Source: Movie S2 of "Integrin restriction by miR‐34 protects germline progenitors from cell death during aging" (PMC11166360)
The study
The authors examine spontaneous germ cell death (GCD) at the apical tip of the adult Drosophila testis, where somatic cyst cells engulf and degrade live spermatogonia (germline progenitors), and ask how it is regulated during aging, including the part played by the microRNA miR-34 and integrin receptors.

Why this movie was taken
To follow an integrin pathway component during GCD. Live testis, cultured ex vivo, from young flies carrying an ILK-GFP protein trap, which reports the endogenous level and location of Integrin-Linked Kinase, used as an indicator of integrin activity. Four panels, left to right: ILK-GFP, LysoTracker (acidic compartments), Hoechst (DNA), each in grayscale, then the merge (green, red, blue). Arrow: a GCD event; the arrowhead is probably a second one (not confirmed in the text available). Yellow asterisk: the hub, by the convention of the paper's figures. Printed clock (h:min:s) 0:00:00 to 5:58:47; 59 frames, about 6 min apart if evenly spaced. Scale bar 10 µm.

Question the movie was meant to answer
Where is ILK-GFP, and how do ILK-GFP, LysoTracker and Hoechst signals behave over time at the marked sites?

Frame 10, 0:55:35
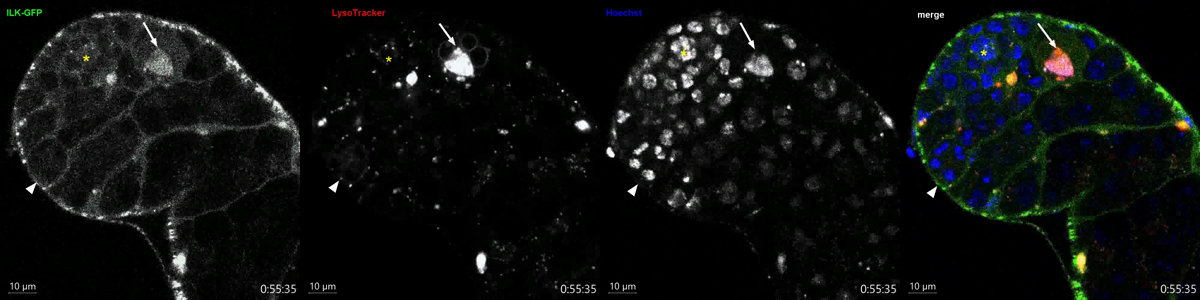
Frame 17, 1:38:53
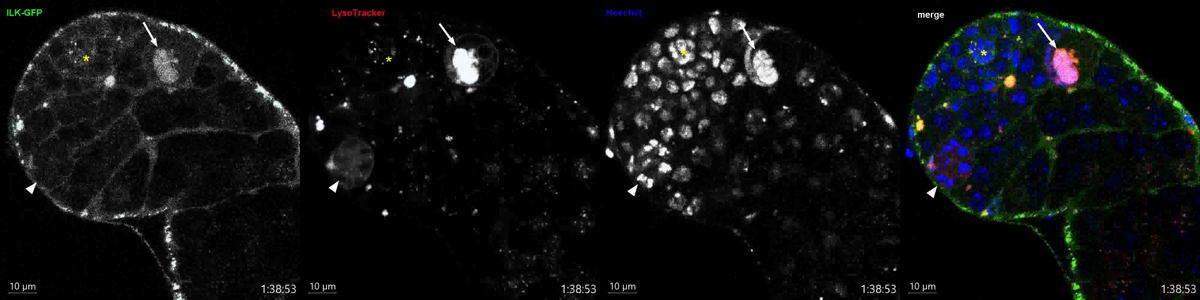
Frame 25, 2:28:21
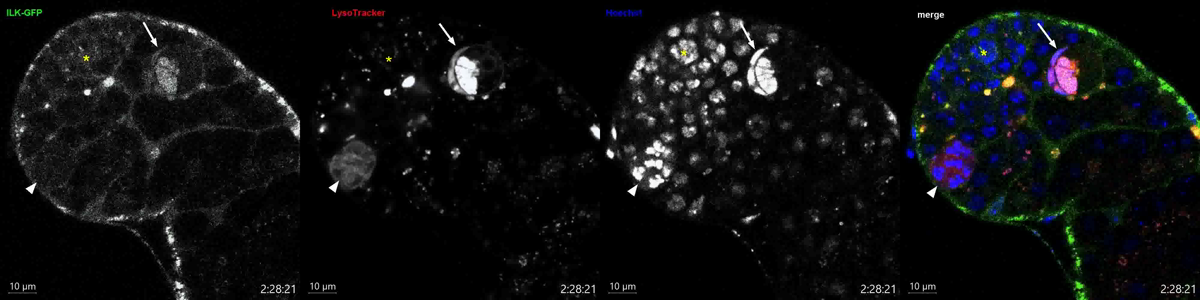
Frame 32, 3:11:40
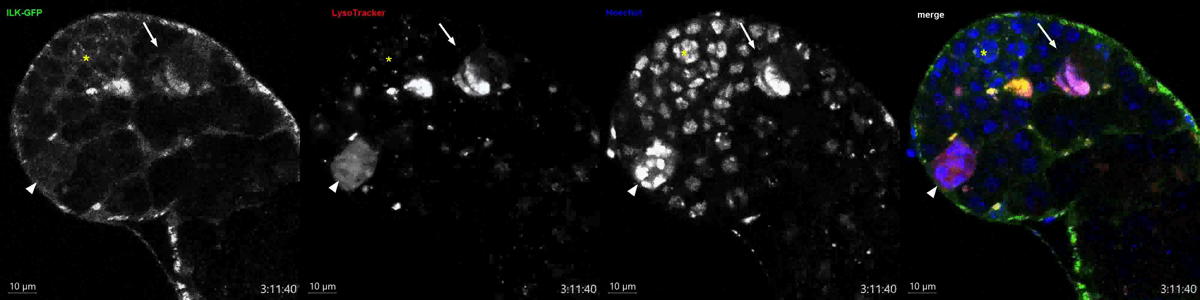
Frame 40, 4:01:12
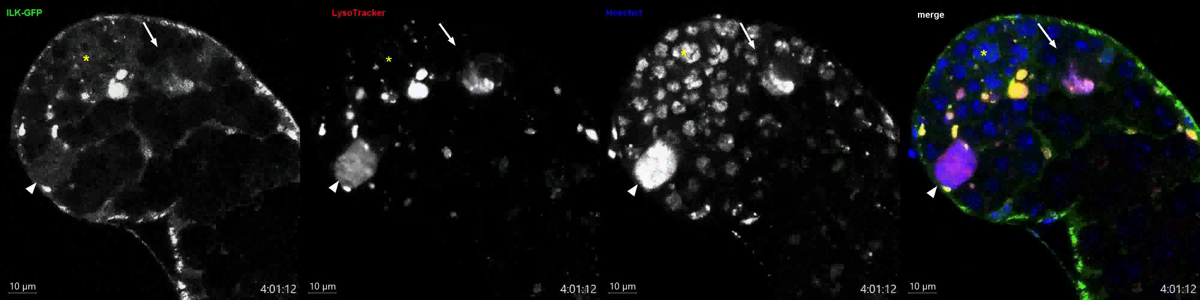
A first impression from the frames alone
Chromatin of a whole clone looks compacted before acidification, stays compacted for more than two hours, then homogenises almost together. Seen: compact, irregular Hoechst clumps, some bar- or petal-like, are present from about 0:37 to 0:49, before a LysoTracker-filled body is clear at about 1:08. They keep much of their arrangement to about 3:30, and the whole body is nearly uniform by 4:01. Known: spermatogonia in a clone are interconnected and divide synchronously, and mitosis is much shorter than this persistence. Inference: acidification may not start the compaction. The clone may have died in, or been locked into, a condensed mitosis-like state before cyst cell acidification. The near-simultaneous loss of clumps suggests one shared failure (nuclear envelopes, cell membranes or chromatin proteins) rather than independent nuclear decay. Entry of this plane into focus at 0:37 limits the onset time, and Hoechst saturation could exaggerate the final merging.

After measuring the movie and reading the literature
Dying germ cell nuclei stay separate, then merge
In the one dying cluster of sperm-precursor cells that could be followed, the DNA became compact and bright at about the same time as the first faint acid signal, stayed as separate lumps for roughly two hours, and then blurred together as DNA stain filled the gaps, a sequence the authors had already described.

What fails comes first. The claim that DNA compacts before acidification is not supported, the early clumps cannot be followed into the late ones, and a mitotic state cannot be tested without a marker. Everything below rests on 1 clone in 1 focal plane of 1 movie.

The core picture is real. Separate bright Hoechst clumps sit inside one acid body, by eye from about frame 8-9 to 36-37, and the body is almost uniform by 39-41. One arrangement is measurably retained from frame 24 to 35, about 68 minutes (correlation 0.74 against 0.32-0.58 in four control regions). Starting from frame 18 the clone does no better than the best control by frame 34, so longer retention rests on the eye alone.

The order is unresolved. Diffuse LysoTracker is barely above all control discs at frame 8 and clearly above at frame 9. No clone nucleus is brighter than the 90th percentile of other nuclei in frames 1-9; 3 of 5 are at frame 10 and 4 of 5 at 11. One measure leans the other way: nuclei look small at frames 8-9, in 3 of 5 and 2 of 6 cases, then return to normal size. Focus was changing through this stretch. The movie legend dates the event to 50 min, with acidification and packed DNA together, although the text says packed DNA was seen with no LysoTracker at the start.

The bars of frames 9-12 suggest condensed chromosomes, and at frames 11 and 13-15 clone nuclei are more elongated than nearly all local groups. But correlation falls to 0.19 by frame 18, below all controls.

The end is gradual. Stain between clumps rises for over an hour while clumps sit near the display ceiling; the clump/gap ratio falls smoothly from 4.9 at frame 25 to 1.06 at 41. The start of that rise coincides with a focus shift, yet an unselected measure rises steadily as well. Three gaps fill about 31 min apart. Total Hoechst also climbs, so dye entry may contribute.

The best explanation is the known course of phagoptosis. Fixed staging shows lamin and DAPI distinct in the acid phase, then lamin lost while DAPI remains (PMC5223112). Live imaging already showed packed nuclei mixing into one bundle (PMC9205596). Cyst-wide synchrony is established (PMC5577909). That lamina loss causes the mixing here is inference. The source paper describes this very event and shows it in Figure 4a-c. Only a one-clone timing is left as new.

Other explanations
Rivals 2-5 can add to the main explanation, so their figures do not sum with it.
1) Death in, or locking into, a mitosis-like state before acidification (about 5%). FOR: bar-like bodies in frames 9-12, rosettes later; clone eccentricity 0.90 at frame 11, above the 95th percentile of local groups (0.81), also slightly above at frames 13-15; small areas at frames 8-9. AGAINST: eccentricity is inside the null range at frames 8-10, 12 and 16 on; bars cannot be followed to the rosettes; haze at frame 9 precedes clear brightening. UNTESTED: no mitotic marker.
2) Acidification causes compaction (about 40%, undecided). FOR: they rise together. AGAINST: small nuclear area at frame 8 when haze is only 5 against a control maximum of 4; 6 min steps cannot order them.
3) Synchronous merging is only saturation (about 10%). FOR: clumps clipped. AGAINST: gaps rise from about 50 to 227, mostly unclipped. Clipping does contribute to the abrupt look.
4) Focus drift makes the apparent onset (about 40% as a contributor). FOR: frame correlation mostly 0.55-0.72 in frames 1-10; different nuclei in view in frames 4 and 8; small area for only 2 frames. AGAINST: cannot explain the later sustained rise.
5) Growing Hoechst entry fills the gaps (about 30% as a contributor). FOR: body mean 50 to over 230 while the reference region stays about 40-60. AGAINST: does not itself erase structure. UNTESTED.

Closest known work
Nearest: PMC9205596 (opened, passages). Same: live LysoTracker + Hoechst (n = 4), LysoTracker-positive spermatogonia with packed DNA in each nucleus, then one bundle; DNA degradation 2-4 h, preceding acidification maintained much longer; Lamin lost in TUNEL-positive debris. Different: other GFP marker, no gap measurement.
PMC11166360 (source, opened): this very event; lacks quantification.
PMC5223112 (opened, passages): four phases; nuclear compartment distinct in acid phase 2, LaminDm0 lost in phase 3 with DAPI remaining. Different: fixed, starvation study.
PMC5577909 (opened, passages): all spermatogonia of a cyst die synchronously through the fusome. Different: mainly irradiation.
PMC12716865 (opened, passages): review; cyst engulfed as one unit.
PMC6613820 (search listing only): ovary parallel.
Left as new: only a one-clone timing (haze frame 9, brightening frame 10, gap filling over about 90 min). Two searches for a mitotic origin found none; limited.

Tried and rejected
LysoTracker onset at 1:08: rejected; haze clears all controls by frame 9. My own first use of the median peak ratio as the onset of compaction: dropped, since it is 1.2-1.5 already in frames 1-4 and ranges 1.26-1.94 from frame 8; replaced by counts of nuclei. Following frames 7-12 clumps to 3:30: failed. Correlation from frame 18 to 34 as proof of persistence: failed (0.44, controls up to 0.44). Bleed-through as the source of the LysoTracker body: unlikely, Hoechst-LysoTracker r is negative through frames 9-44 apart from about zero at 16-17. Merge blue channel to escape saturation: also clipped. ILK-GFP as independent marker: not used, since it follows LysoTracker in the body (r 0.45-0.80) and Hoechst at frame 59 (0.70). Movie S1 as a replicate: fixed. Gap seeds outside the body in a check were dropped; only 3 lay inside.

